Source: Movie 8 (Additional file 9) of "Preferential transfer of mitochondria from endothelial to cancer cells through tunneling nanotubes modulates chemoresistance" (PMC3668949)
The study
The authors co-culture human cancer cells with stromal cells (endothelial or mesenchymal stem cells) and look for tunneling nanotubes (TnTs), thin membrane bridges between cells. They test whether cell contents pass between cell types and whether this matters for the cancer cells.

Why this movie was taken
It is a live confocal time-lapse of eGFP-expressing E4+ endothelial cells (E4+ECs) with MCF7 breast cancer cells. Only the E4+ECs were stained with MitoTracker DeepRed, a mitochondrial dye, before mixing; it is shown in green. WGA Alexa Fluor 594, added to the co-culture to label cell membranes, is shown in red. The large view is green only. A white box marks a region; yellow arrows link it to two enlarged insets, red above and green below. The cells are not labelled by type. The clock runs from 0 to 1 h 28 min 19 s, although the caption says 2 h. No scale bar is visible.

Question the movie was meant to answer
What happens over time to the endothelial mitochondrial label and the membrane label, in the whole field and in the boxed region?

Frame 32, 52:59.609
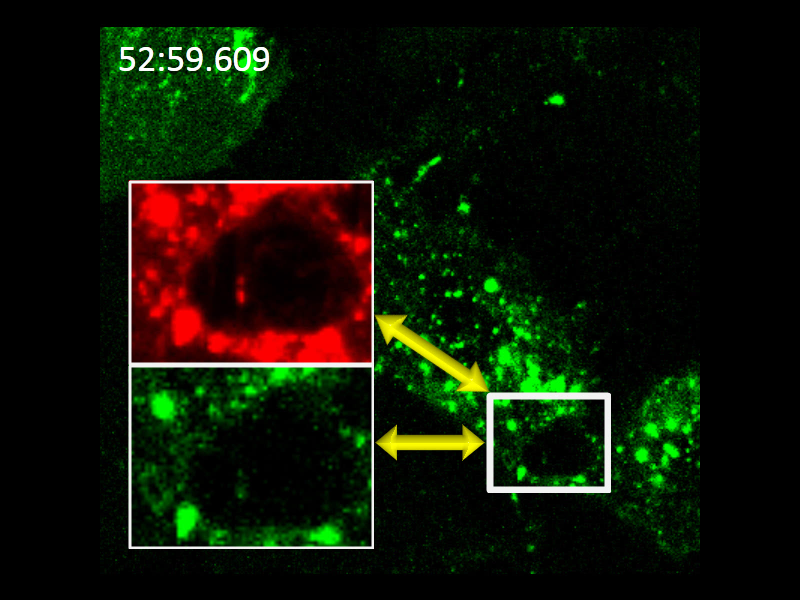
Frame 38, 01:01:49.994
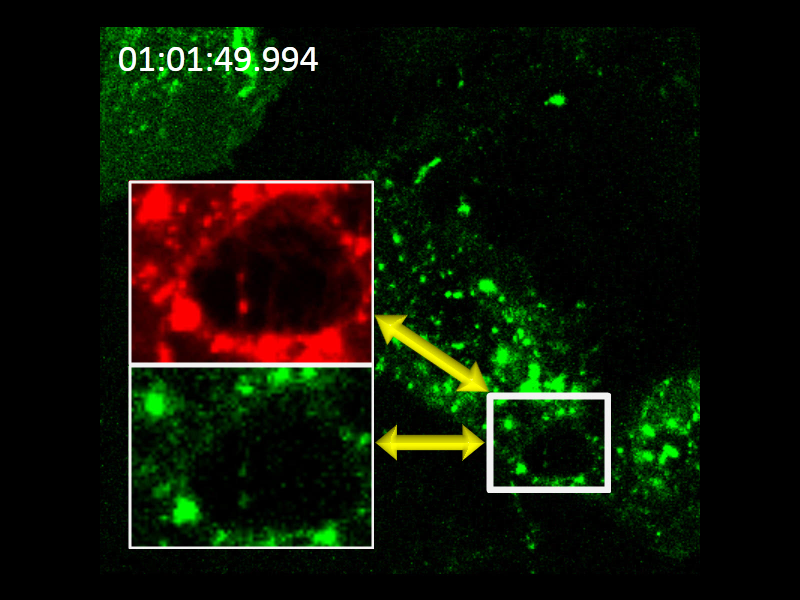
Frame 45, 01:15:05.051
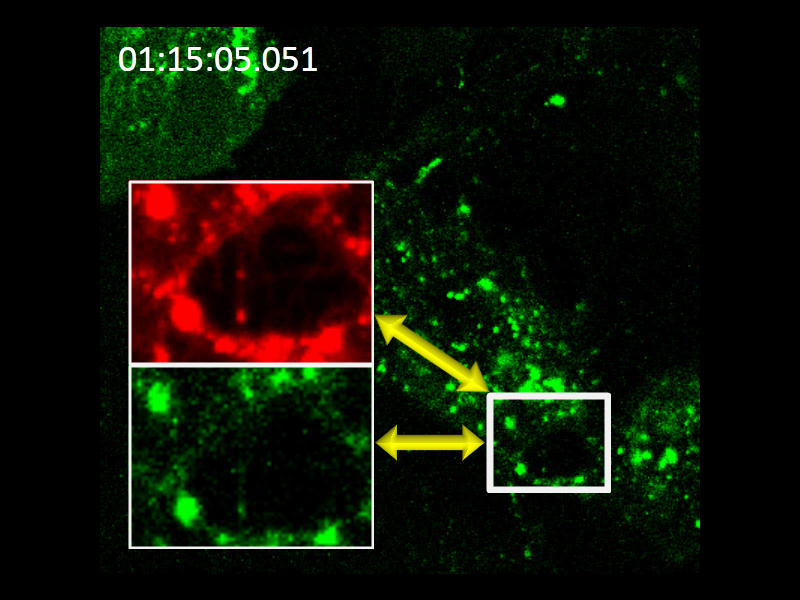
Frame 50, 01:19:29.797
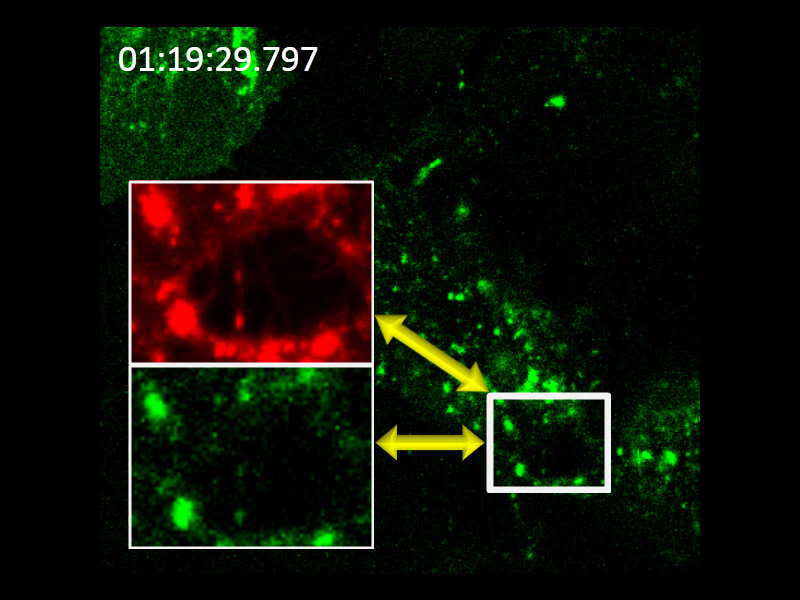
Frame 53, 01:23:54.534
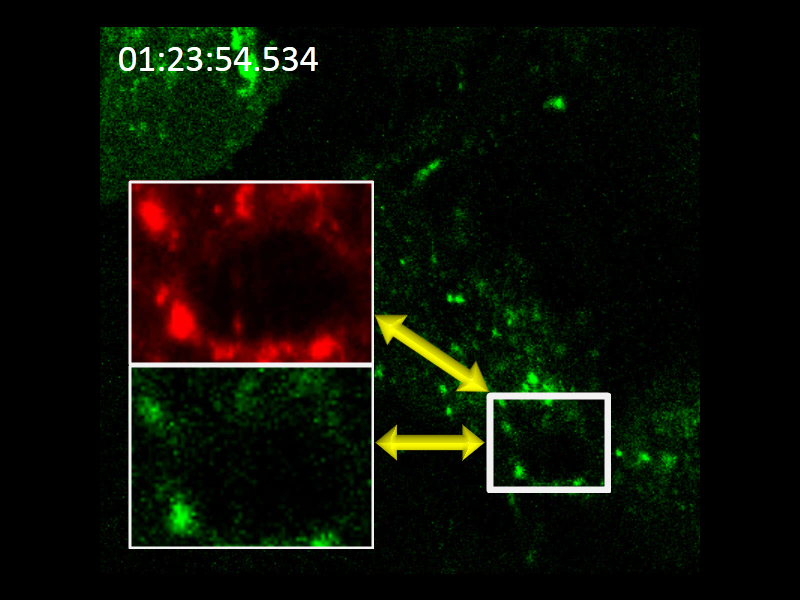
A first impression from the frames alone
The body stretches and splits into two linked beads; the leading one advances while the trailing one slips back or stalls. Seen: one short body at 44-48 min becomes two touching beads by 53 min and two distinct beads by 57-62 min, joined by a thin WGA line. The leading bead is brighter and keeps moving until it nearly stops, while the trailing bead stays almost in place. It had stretched once before, at 31-40 min, and then shortened again. Inference: this cycle suits a deformable object, such as a membrane bulge pearling under tension, cargo dividing inside a tube, or two vesicles that were always separate but unresolved. Rigid cargo sliding as one unit fits poorly.

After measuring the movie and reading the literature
Body on a thin strand parts into two
In one movie, a bright body creeping along a thin strand separates into a larger bead that keeps moving and a smaller bead that stays near mid-strand, with a faint membrane link between them.

This is one event on one strand in one movie, and its cause cannot be tested on this file. No z-stack, second mitochondrial marker or bleed-through control was found, and images come 4.4 min apart.

What is seen. In a gap beside a cell, a WGA-bright body moves down a thin strand for over an hour. At 26.5 min it is compact. At 31-40 min it is two unequal parts 14 display px apart. They close up at 44-49 min. At 53 min they are 14.5 px apart, at 57 min 28.6 and at 80 min about 46. The larger bead keeps going and slows; the smaller one steps back 9.3 px between 53 and 57 min, recovers 4.3, then stalls. Field drift is at most 0.3 px per axis per step and the gap's edges move 0-3 px per step over the split, so the parting is real. WGA on the stretch between the beads is brighter than on the strand behind them.

What it means. A single rigid piece is ruled out. Two readings remain about equal. Two units that meet and part fit the unequal parts at 31-40 min, whose WGA ratio is close to the final one. One body dividing fits the link, and the compact body at 26.5 min, which already holds about the whole later two-bead signal. That measurement went against my first preference, and I have lowered it. Pearling under tension is weaker: only two unequal beads, tension unmeasured. A second vesicle arriving is unlikely because summed WGA does not rise at the split; against me, a sum that includes the link does rise after 62 min, from about 35k to 39-50k. A lengthening link or the nearby cell edge may explain it.

What the beads are is open. Their mitochondrial signal is mostly within the range of equally WGA-bright spots elsewhere, and green follows red throughout the inset. Figure 4B shows stained material all round the gap, so a bridge between two cells is not shown.

The paper. It uses this movie for mitochondrial transfer. Figure 4B arrows one spot and leaves out the trailing bead. Figures 2, 3, 5, S2, S4 and S5 add no split. In other files the count is 0 of 4 independent, a weak test.

The nearest known result is PMC11035862, where a mitochondrion divided inside a nanotube and its parts went opposite ways; backtracking is reported too. What is left as new is a parting that first closed again, and a part left mid-strand on a link, once.

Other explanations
1. One membrane body or mitochondrion dividing (about 40%, the equal of two units). For: compact body at 26.5 min holding the whole signal, link, published precedent. Against: earlier reversible parting into unequal parts; mitochondrial identity not shown.
2. Pearling of the tube membrane under tension (about 10%). For: beads plus link. Against: only two unequal beads, and the body travelled for 26 min before parting. Tension untested.
3. A second vesicle entering focus or arriving (about 7%). Against: no rise in summed WGA at the split. For, in part: fixed-aperture WGA rises from 35k to 39-50k after 62 min; this can also come from the lengthening link or the nearby cell edge.
4. Drift, repeated frames or saturation (under 3%). Against: checks.
5. Not a bridge between two cells but a fold or retraction fibre across a gap (open; independent of the above). Figure 4B shows WGA-stained material all round the gap; cell identity at the ends is not shown.

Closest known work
PMC11035862 (opened) is the nearest: in live H28 mesothelial nanotubes a mitochondrial fission was detected 'leading to bidirectional movements along TNT1' (its Fig 4B, Video 3, one image per 30 s); it also reports membrane bulging and rare transient backtracking. SAME: a body in a nanotube separates and the parts move differently, with backtracking known. DIFFERS: one cell type, specific mitochondrial dye, median speed 1.4 µm/min. LEFT AS NEW here, n = 1: a first parting that closes again, a part left at mid-strand, a WGA link between the parts. PMC7018976 (opened): model of beads on nanotubes with a barrier to fusion; no observed split. PMC6334941 and PMC11900186 (abstracts only): theory of particles in membrane tubes; tension-driven bulging of retraction fibres. PMC4476149, PMC9806176 (opened): no split in the passages returned. PMC10598779 (opened): no match to the search words.

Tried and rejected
Drift or repeated frames as the cause of the split: rejected. Second body entering at the split: not supported, no rise then, though the fixed-aperture sum rises after 62 min. My first preference for two pre-existing units: withdrawn, because the compact 26.5 min body already holds about the whole two-bead signal. Conserved WGA as proof of anything exact: rejected, sums before 27 min vary (about 21-34k in single-body fits from 18 to 27 min) and some pixels are near the display maximum. Mitochondrial identity from green: bead values mostly fall within those of equally red spots elsewhere and green rises with red throughout (unsaturated correlation 0.76-0.79), so bleed-through or shared endosomal label is possible, not proven. Two-part structure before 31 min: two-Gaussian fits are poorly constrained, no claim. A repeat in Movie 5: one or two bright spots in frames 28-36, too compressed and too near the arrow to call.

